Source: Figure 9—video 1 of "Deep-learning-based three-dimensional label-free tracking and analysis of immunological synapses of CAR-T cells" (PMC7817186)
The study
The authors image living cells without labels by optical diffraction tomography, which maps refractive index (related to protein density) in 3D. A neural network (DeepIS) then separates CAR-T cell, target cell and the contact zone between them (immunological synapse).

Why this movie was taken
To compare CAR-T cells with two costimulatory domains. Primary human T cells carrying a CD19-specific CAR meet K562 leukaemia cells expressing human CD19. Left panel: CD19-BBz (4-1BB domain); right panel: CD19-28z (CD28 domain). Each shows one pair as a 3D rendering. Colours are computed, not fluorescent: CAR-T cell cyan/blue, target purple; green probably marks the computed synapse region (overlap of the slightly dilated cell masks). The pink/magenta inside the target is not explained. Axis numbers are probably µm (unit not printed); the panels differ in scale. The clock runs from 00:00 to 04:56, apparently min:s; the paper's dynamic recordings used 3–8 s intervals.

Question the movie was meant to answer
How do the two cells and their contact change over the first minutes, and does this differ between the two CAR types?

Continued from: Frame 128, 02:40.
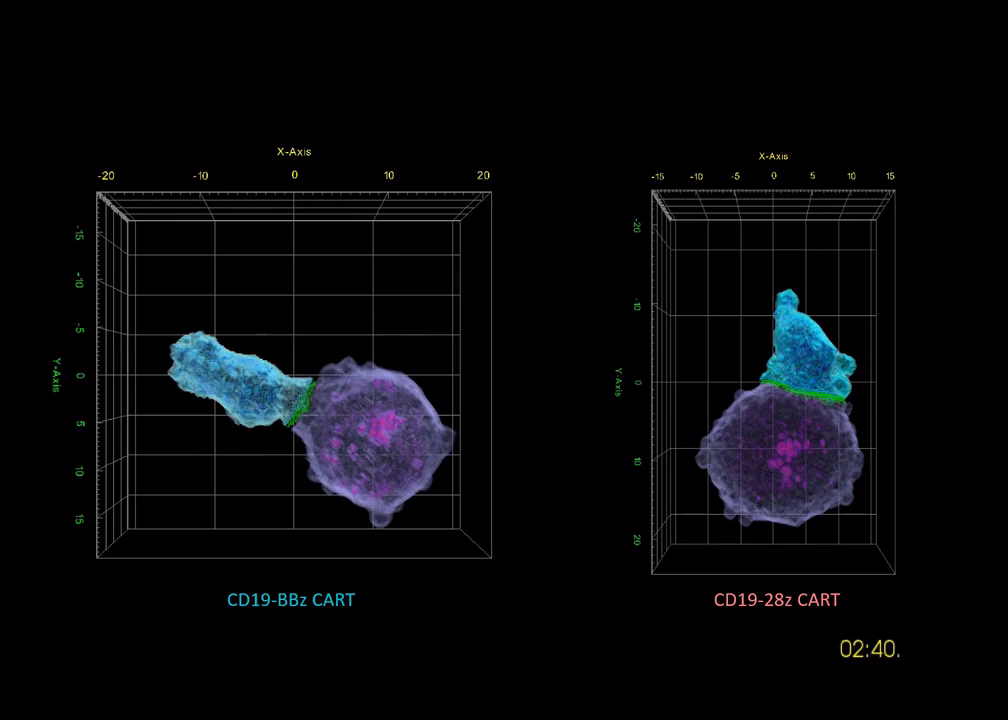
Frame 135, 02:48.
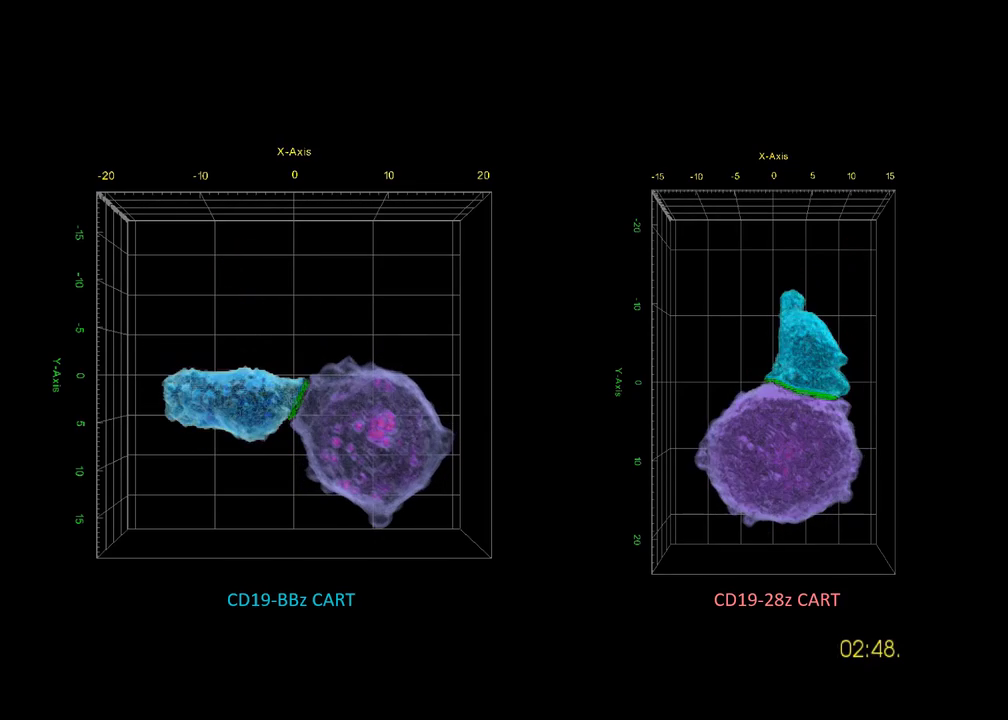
The CD19-BBz cell draws its flared foot back into its body while staying fastened nearly end-on. Its dense, thick front now reaches almost to the target, where a narrower, organelle-poor foot stood before. Cytoplasm has probably moved into the foot as its actin-rich margin retracted. The contact shortens from about 5.5-6 to 5 µm, so the latest spreading gain is largely lost, although a different viewing angle on a tilted synapse could exaggerate this. The far end swings about 5 µm and becomes blunter without the cell clearly shortening, so adhesion still works as a hinge.

The CD19-28z cell draws its margins in slightly: both edges of its base pull back by about 0.5 µm, and its two side bulges become slimmer but remain. The marked synapse shortens from about 10.5-11 to 10 µm, but the target turns opaque in the same step and can hide the end of the interface, so any true loss of contact is probably smaller. The trailing process persists.

The BBz partner's bleb persists, and neither target shows clear damage.

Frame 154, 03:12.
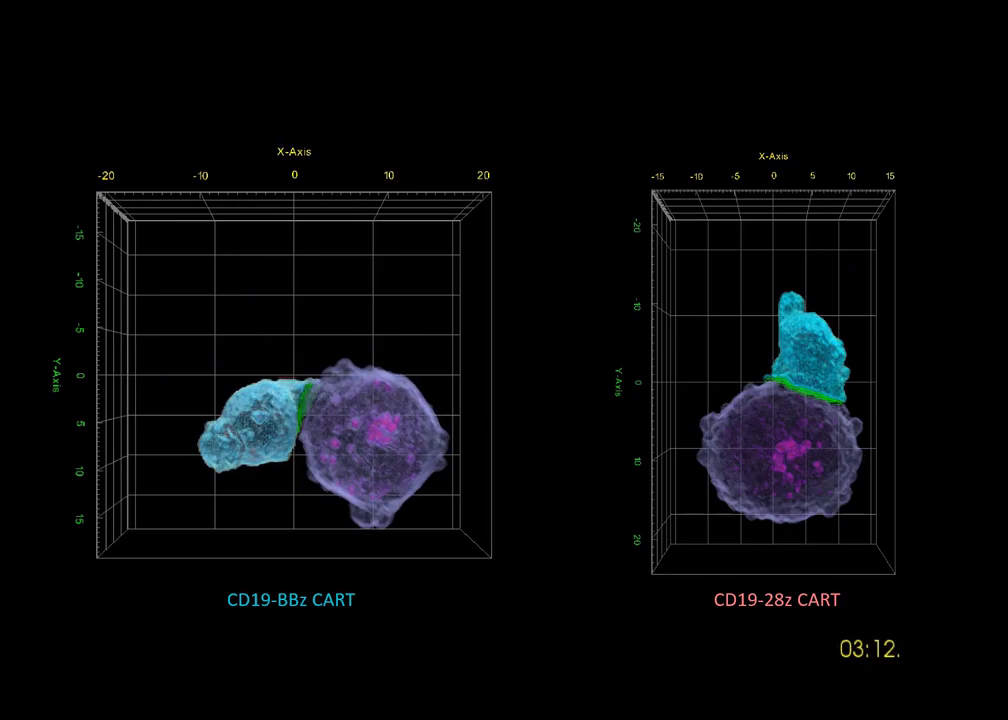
The CD19-BBz cell keeps swinging on its synapse and then continues, slowly, to compact onto its target. Its far end swings about 6 µm by 2:56, slows and almost stops by 3:12. The body is no shorter until about 3:04, then shortens by roughly 1 µm and thickens behind the synapse, adding to the larger shortening seen before 2:48. A crease now separates the rounded main body from a smaller rear lobe. Cortical contraction is probably driving cytoplasm forward, although tilt in depth could add to the shortening. The contact recovers from about 5 to 6 µm, mostly by 2:56, and then holds, so the loss at 2:48 was brief. A cleft still separates the overhanging body from the target beside the synapse.

The CD19-28z cell regains roughly 0.5-1 µm, reaching 10.5-11 µm as its remaining side bulge flattens into the base; most of this comes before the target's rendering changes again. The trailing process persists.

Both targets show more small blebs: several around the 28z partner by 3:04, and a broader cluster at the BBz partner's existing bleb. This may reflect cortical stress, but K562 cells lacking CD19 also bleb in this study's control movie without any stable synapse. The outlines remain intact and killing is not established.

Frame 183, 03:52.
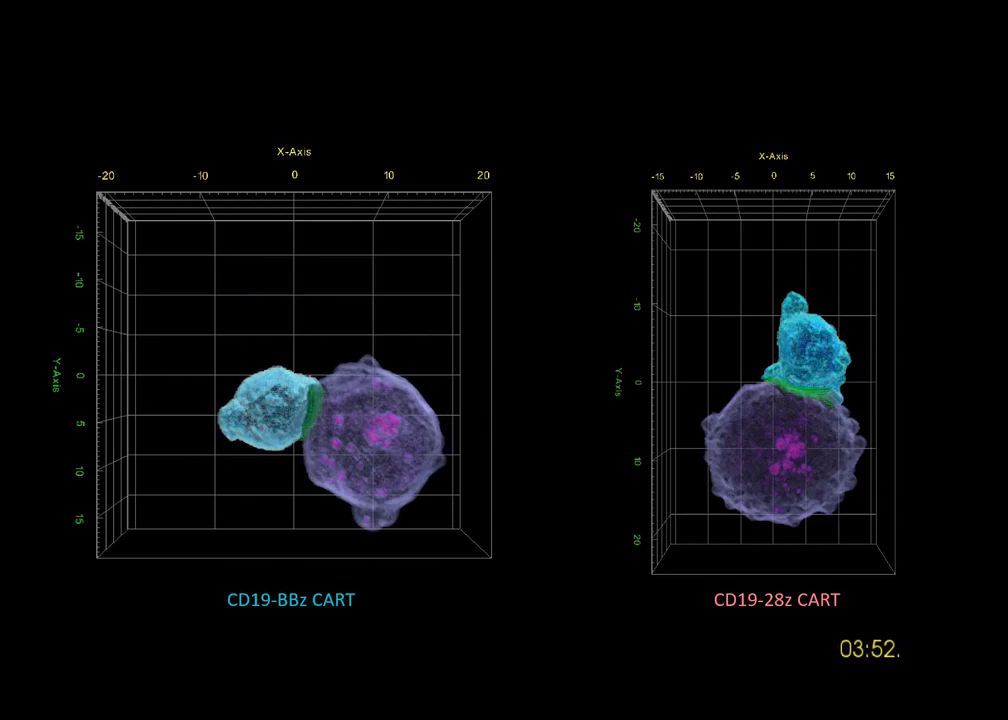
The CD19-BBz cell carries its compaction further and seats its body on the target. It shortens by about 2.5-3 µm, to roughly 12 µm, mostly by 3:36, and the rear lobe shrinks to a small knob. The far end meanwhile shifts steadily, by about 4 µm in all including the shortening, bringing the cell more squarely end-on. The cleft beside the synapse closes as the rounded body comes flush with the target. Cortical contraction is probably gathering the rear, while adhesion gives cytoplasm an anchor to move toward. The contact lengthens only slightly, from about 6 to 6.5 µm; its thicker band may mean a broader interface or a more oblique view.

The CD19-28z cell holds roughly 10-10.5 µm of contact. Small ruffles or blebs form at one margin, while a foot at the other creeps about 1 µm along the target without clearly adding computed contact. The trailing process persists, so the BBz cell has rounded up more, despite its smaller synapse.

Both targets remain blebbed but intact, so killing is not established.

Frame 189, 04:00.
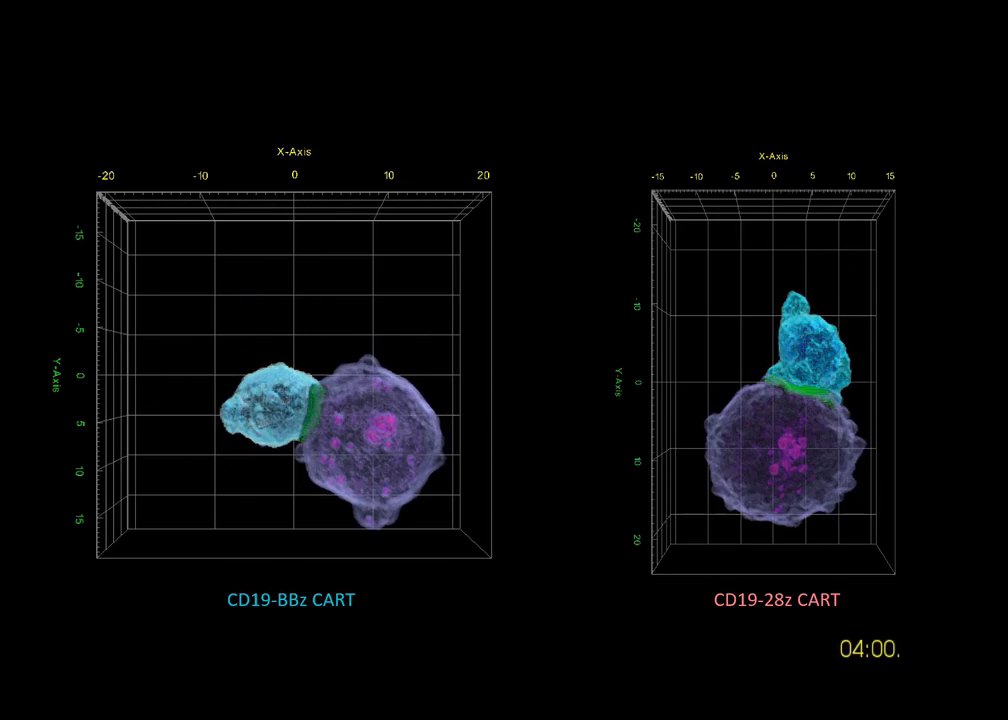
The CD19-BBz cell has settled into a stable synapse, and its target shows a new small bleb beside it. The bleb, about 1 µm high, appears on the leukaemia cell just beyond one edge of the contact. T-cell pulling or pushing may have locally weakened the target's cortex, letting internal pressure lift the membrane. But this target already bore small blebs close to the T cell's tip in the first minute, and others far from the synapse, so the position alone does not tie this one to T-cell force. K562 cells lacking CD19 also bleb in this study's control movie. In its longer killing movie, by contrast, large lasting blebs rose beside the synapse about 9 minutes after contact. Here the outline and dense spots are unchanged, so killing is not established.

The BBz contact stays near 6.5 µm. The T cell's rear knob blends a little further into the body and shifts by about 0.5 µm, so compaction has slowed.

The CD19-28z cell smooths the small bulges on its flank while its contact holds near 10 µm and its trailing process persists. Those bulges were therefore transient ruffles or blebs that did not visibly enlarge the synapse.

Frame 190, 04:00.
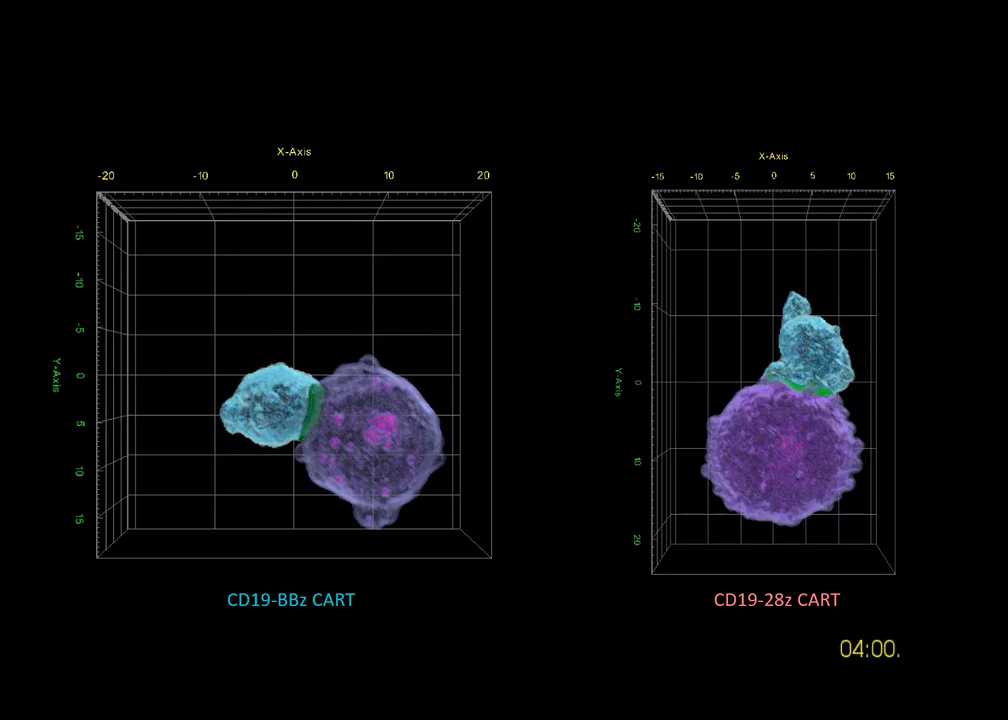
The CD19-28z cell is again remodelling the edges of its synapse while its centre stays attached. The foot that had crept along the target draws back into a rounded lobe, and the marked contact shortens from about 10-10.5 to 9.5 µm. At the opposite edge, the flared base rounds into a small bulge without adding contact. The foot's tip was probably only loosely bound, so cortical contraction or actin turnover could pull it back. The target also turns opaque in this step and may hide the end of the interface, so the change in the foot's shape is better evidence of retraction than the contact length. A small flank bulge also returns, so the smoothing I noted was brief. The trailing process holds its length.

The 28z partner's small blebs change along its far side, with one flattening and another appearing, which suggests reversible cortical activity. Its opaque interior is rendering, not damage.

The 28z view refreshes just after the clock and the BBz view, so this change spans about 8 s. The unchanged BBz pair therefore says nothing about a pause in that cell.

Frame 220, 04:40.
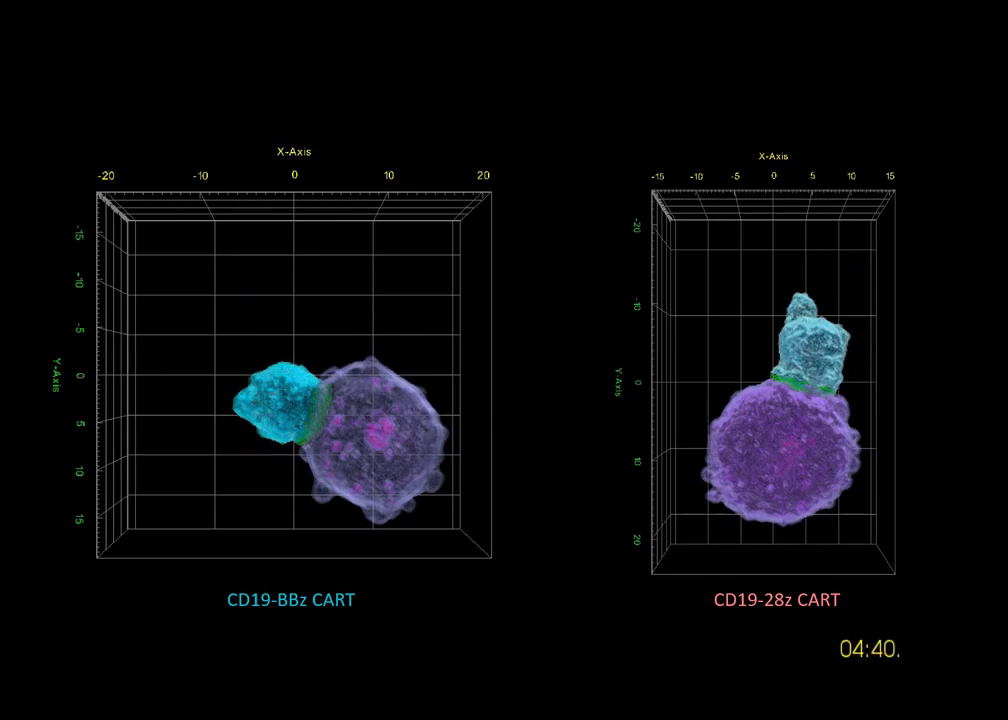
The CD19-BBz cell compacts further onto its synapse while its target's cortex becomes more unstable. The T cell's far end draws in by about 1 µm as the contact grows modestly, from about 6.5 to 7 µm, and its band thickens. Contraction and adhesion are probably pressing membrane onto CD19, although a more oblique view could also thicken the band. At 4:16 the computed contact briefly extends about 1.5 µm over the bleb beside the synapse, as if bleb and T cell were pressed together there. By 4:24 the bleb has flattened and the extension is gone, so that touch was reversible. New blebs appear well away from the contact, first at 4:16, and persist. This suggests wider cortical weakening or pressure; a lytic attack is possible, but the outline and dense spots remain intact.

The CD19-28z cell draws in its overhanging margins, mostly by 4:24, becoming a straight-sided column over a contact that stays near 9-9.5 µm. A shoulder forms at its rear, probably as contraction redistributes cytoplasm. The trailing process persists, so even this established synapse has not made the cell round up fully.

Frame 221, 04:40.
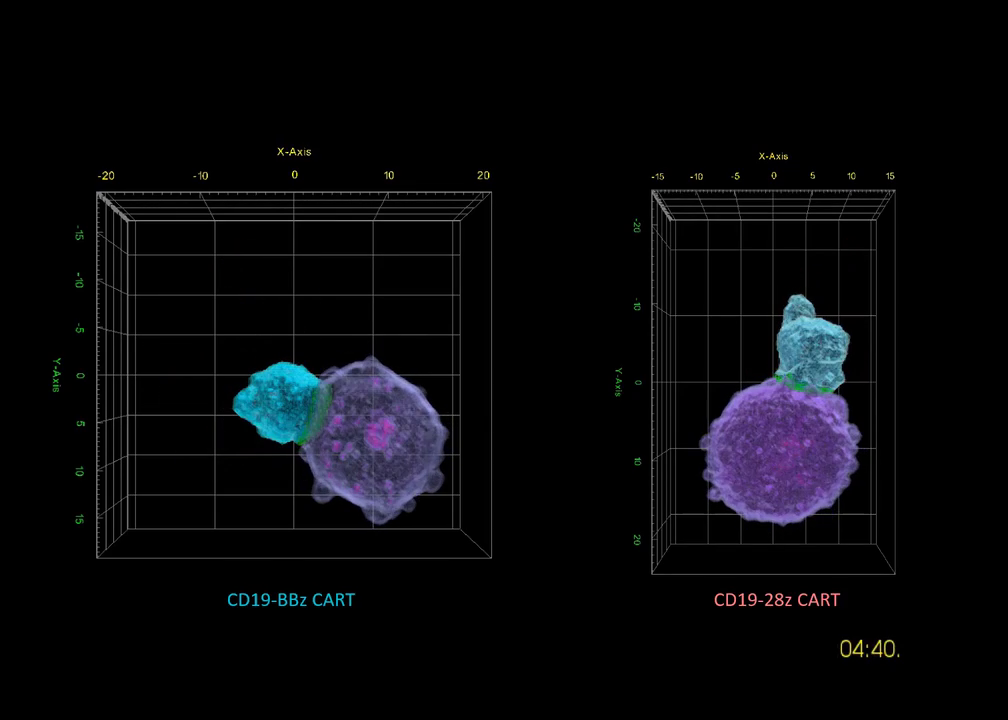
The CD19-28z cell loosens the margins of its synapse while the middle stays attached. The computed contact shortens from about 9-9.5 to 8.5-9 µm, with the target's rendering unchanged. One edge draws in by roughly 0.5 µm beneath a new oblique fold in the T cell's base, and the contact there looks patchy. At the other edge, the base rounds outward over the target without adding contact. Cortical contraction or actin turnover is probably peeling weakly bound membrane off CD19, although the target membrane may hide part of the interface. The rear shoulder and trailing process persist, so the cell remains anchored and not fully rounded.

The 28z partner pushes out a new bleb, about 1 µm high, on its flank away from the synapse, while its outline stays intact. This continues its scattered cortical blebbing and does not establish killing.

The 28z view refreshes just after the clock and the BBz view, so these changes took about 8 s; the unchanged BBz pair does not show a pause in that cell.

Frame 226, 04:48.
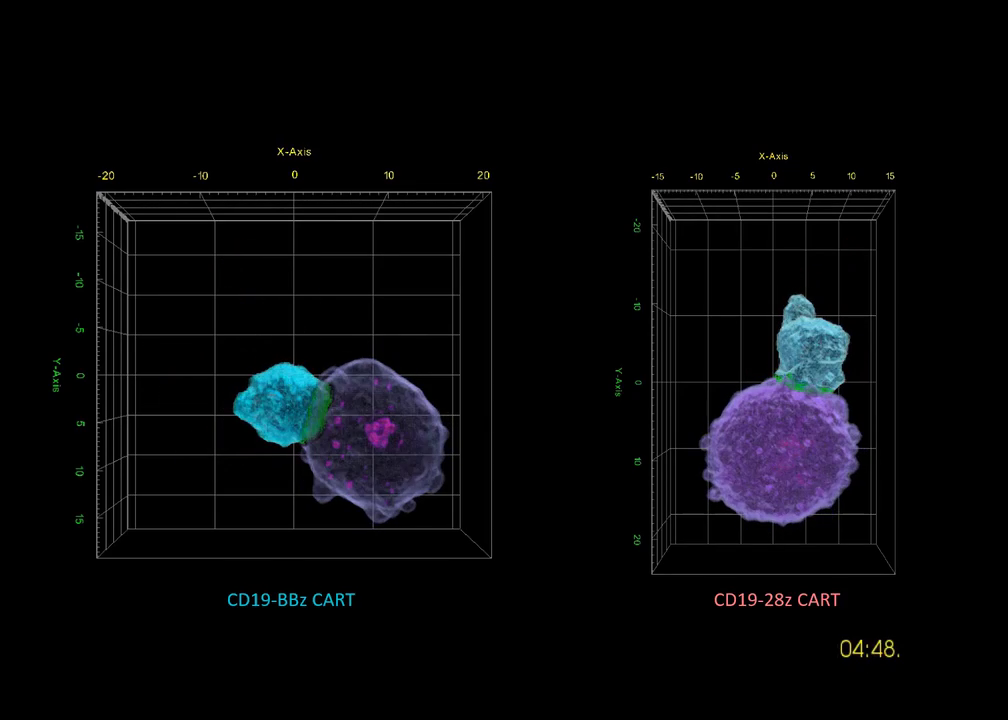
The CD19-BBz cell holds its synapse with little visible change, as expected of a contact that has finished most of its spreading. The contact stays near 7 µm, and the T cell's far end does not move, so the compaction seen up to 4:40 has slowed or stopped over these 8 s. The contact stands out more sharply, but the target is rendered more transparently here, so this need not mean a tighter or larger synapse.

The target's cortex makes only minor adjustments. A small peak opposite the blebbed side smooths out and a small flank bleb flattens, while the larger blebs persist. Such reversals probably reflect actin reassembling beneath some blebs, which fits a living, contractile cortex. The dense spots keep their positions and the outline is intact, so lysis is not apparent.

The CD19-28z pair is identical to the previous frame, probably because the panels update separately, so it gives no evidence of a pause.

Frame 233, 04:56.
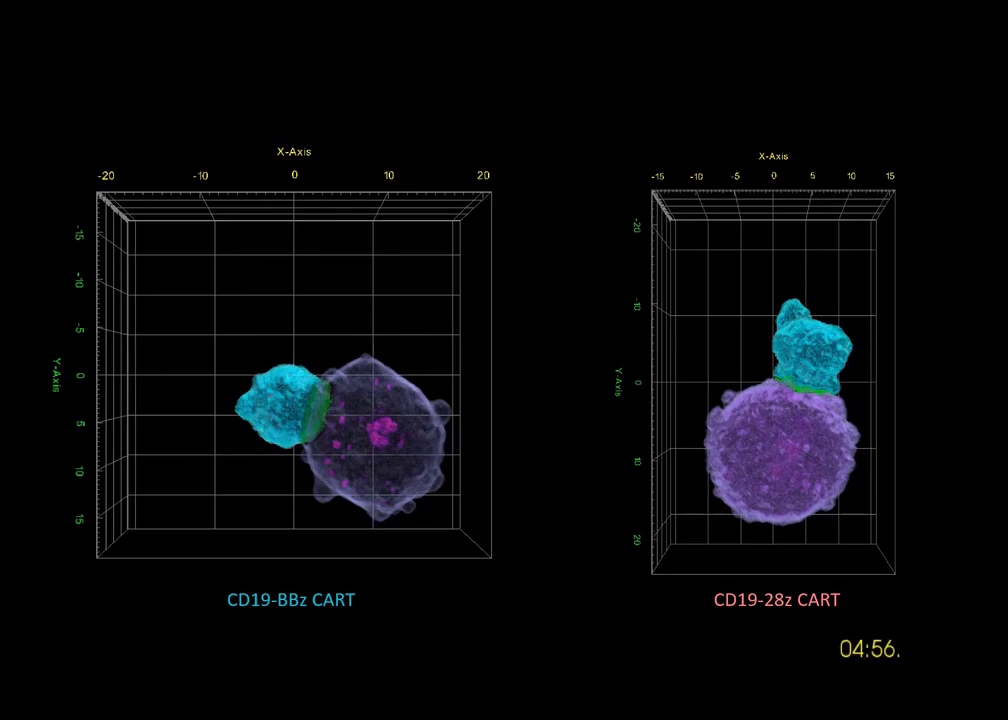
The CD19-28z cell stays firmly anchored while cortical contraction reshapes the body above its synapse. The oblique basal fold smooths out, the overhanging margin draws in by roughly 0.5-1 µm and the rear shoulder bulges over a narrower waist, suggesting that cytoplasm is being pushed rearward. The contact looks continuous again, at about 8.5-9 µm. Because this coincides with a rendering change, the peeling I inferred may have been partly apparent. The trailing process leans about 1 µm sideways but persists.

The CD19-BBz cell keeps its compact shape and roughly 7 µm contact. Both targets still remodel their cortex: a new bleb rises across from the BBz synapse, and another appears several microns from the 28z contact as a flank bleb flattens. Neither target visibly lyses.

Over five minutes, the 28z cell spread early and compacted gradually, losing about a third of its height but keeping a short trailing process. The BBz cell pivoted first, shortening as it turned end-on, and finished more rounded. One pair each cannot assign this difference to the costimulatory domain.

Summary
A CAR-T cell recognises CD19 through its CAR. CD3ζ signalling, adhesion and actin remodelling then turn first touch into a synapse; these molecules are not imaged here.

Both T cells began elongated, with no clearly computed contact (0:00). The CD19-28z cell spread its front to about 8–9 µm by 0:24 and reached about 10 µm by 0:56. It measured up to 10.5–11 µm between 1:36 and 3:12 and ended near 8.5–9 µm. Its edges kept remodelling, but several apparent gains and losses (2:24, 2:48, 4:00) coincide with the target switching between see-through and opaque, so changes of about 1 µm there are only partly real. The CD19-BBz cell hung by a small tip contact, about 3.5–4 µm at 1:20, and swung around it. Its contact reached 5.5–6 µm by 2:40. The cell shortened from about 20 µm at 2:16 to roughly 10–11 µm and was seated over a 7 µm contact by 4:40.

The 28z cell also compacted, from about 17–18 to 12 µm, and its trailing process roughly halved, though it never fully rounded. Both targets blebbed but stayed intact. Lengths are projections, with a scale uncertain by about 10%.

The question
The movie partly answers it. The change in each pair is clear: absent contact at 0:00 becomes a lasting synapse by 4:56, while both T cells compact. The two pairs differ mainly in order and pace. The 28z cell spread first, within about 24 s, and compacted gradually (compare 0:16–0:24, 1:20 and 2:40). The BBz cell pivoted first and compacted from 2:16 onward, losing nearly half of its shortening by 2:48, while still turning, and the rest more slowly (compare 2:16, 2:48, 3:36 and 4:56). The contact gap narrowed from about 5–6 µm at 1:20 to 1–2 µm at 4:56. One pair per CAR, different starting postures and projected lengths cannot show that the costimulatory domain caused this. Compaction alone is not proof of synapse maturation: in this study's control, a CAR-T cell touched a K562 cell lacking CD19, left it, and rounded up alone by about 4 minutes.

Five minutes is also short for comparing killing. In another study, CD28-type CD19 CAR-T cells killed their targets within about 20 minutes, whereas 4-1BB-type cells kept gathering CAR at the synapse past 50 minutes [PMC11721525].

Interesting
1. The BBz cell swung through large angles on a small contact (1:36–2:48) without detaching. Early adhesion may bear load before the cell body commits. The control cell, by contrast, left its CD19-negative target without a stable synapse. I am confident of the pivot, but not of the molecules. LFA-1 blockade, or measuring detachment force on CD19-negative targets, would separate integrin from CAR adhesion.

2. The 28z synapse kept its middle while lobes and ruffles formed and were reabsorbed at its margins (0:32–0:56, 1:36–2:40, 3:52–4:40). Its edge may keep sampling CD19 through actin turnover. I am sure of the marginal lobes but less sure that contact itself was repeatedly lost, because of the rendering switches. Fast actin and CAR imaging with Arp2/3 or myosin inhibition would test it.

3. Target blebs rose and flattened both beside and far from the synapse. One beside the BBz contact appeared at 4:00, was briefly included in the computed contact at 4:16 and had flattened by 4:24. They could reflect T-cell force, sublytic perforin damage or ordinary K562 blebbing. The last is plausible, since blebs were present at 0:00 and the CD19-negative control target also blebs without a synapse. In the study's killing movie, large lasting blebs appeared only about 9 minutes after contact. I am sure of the blebs, unsure of the cause. Calcium and propidium iodide imaging, perforin-deficient CAR-T cells and targets imaged alone would distinguish these.

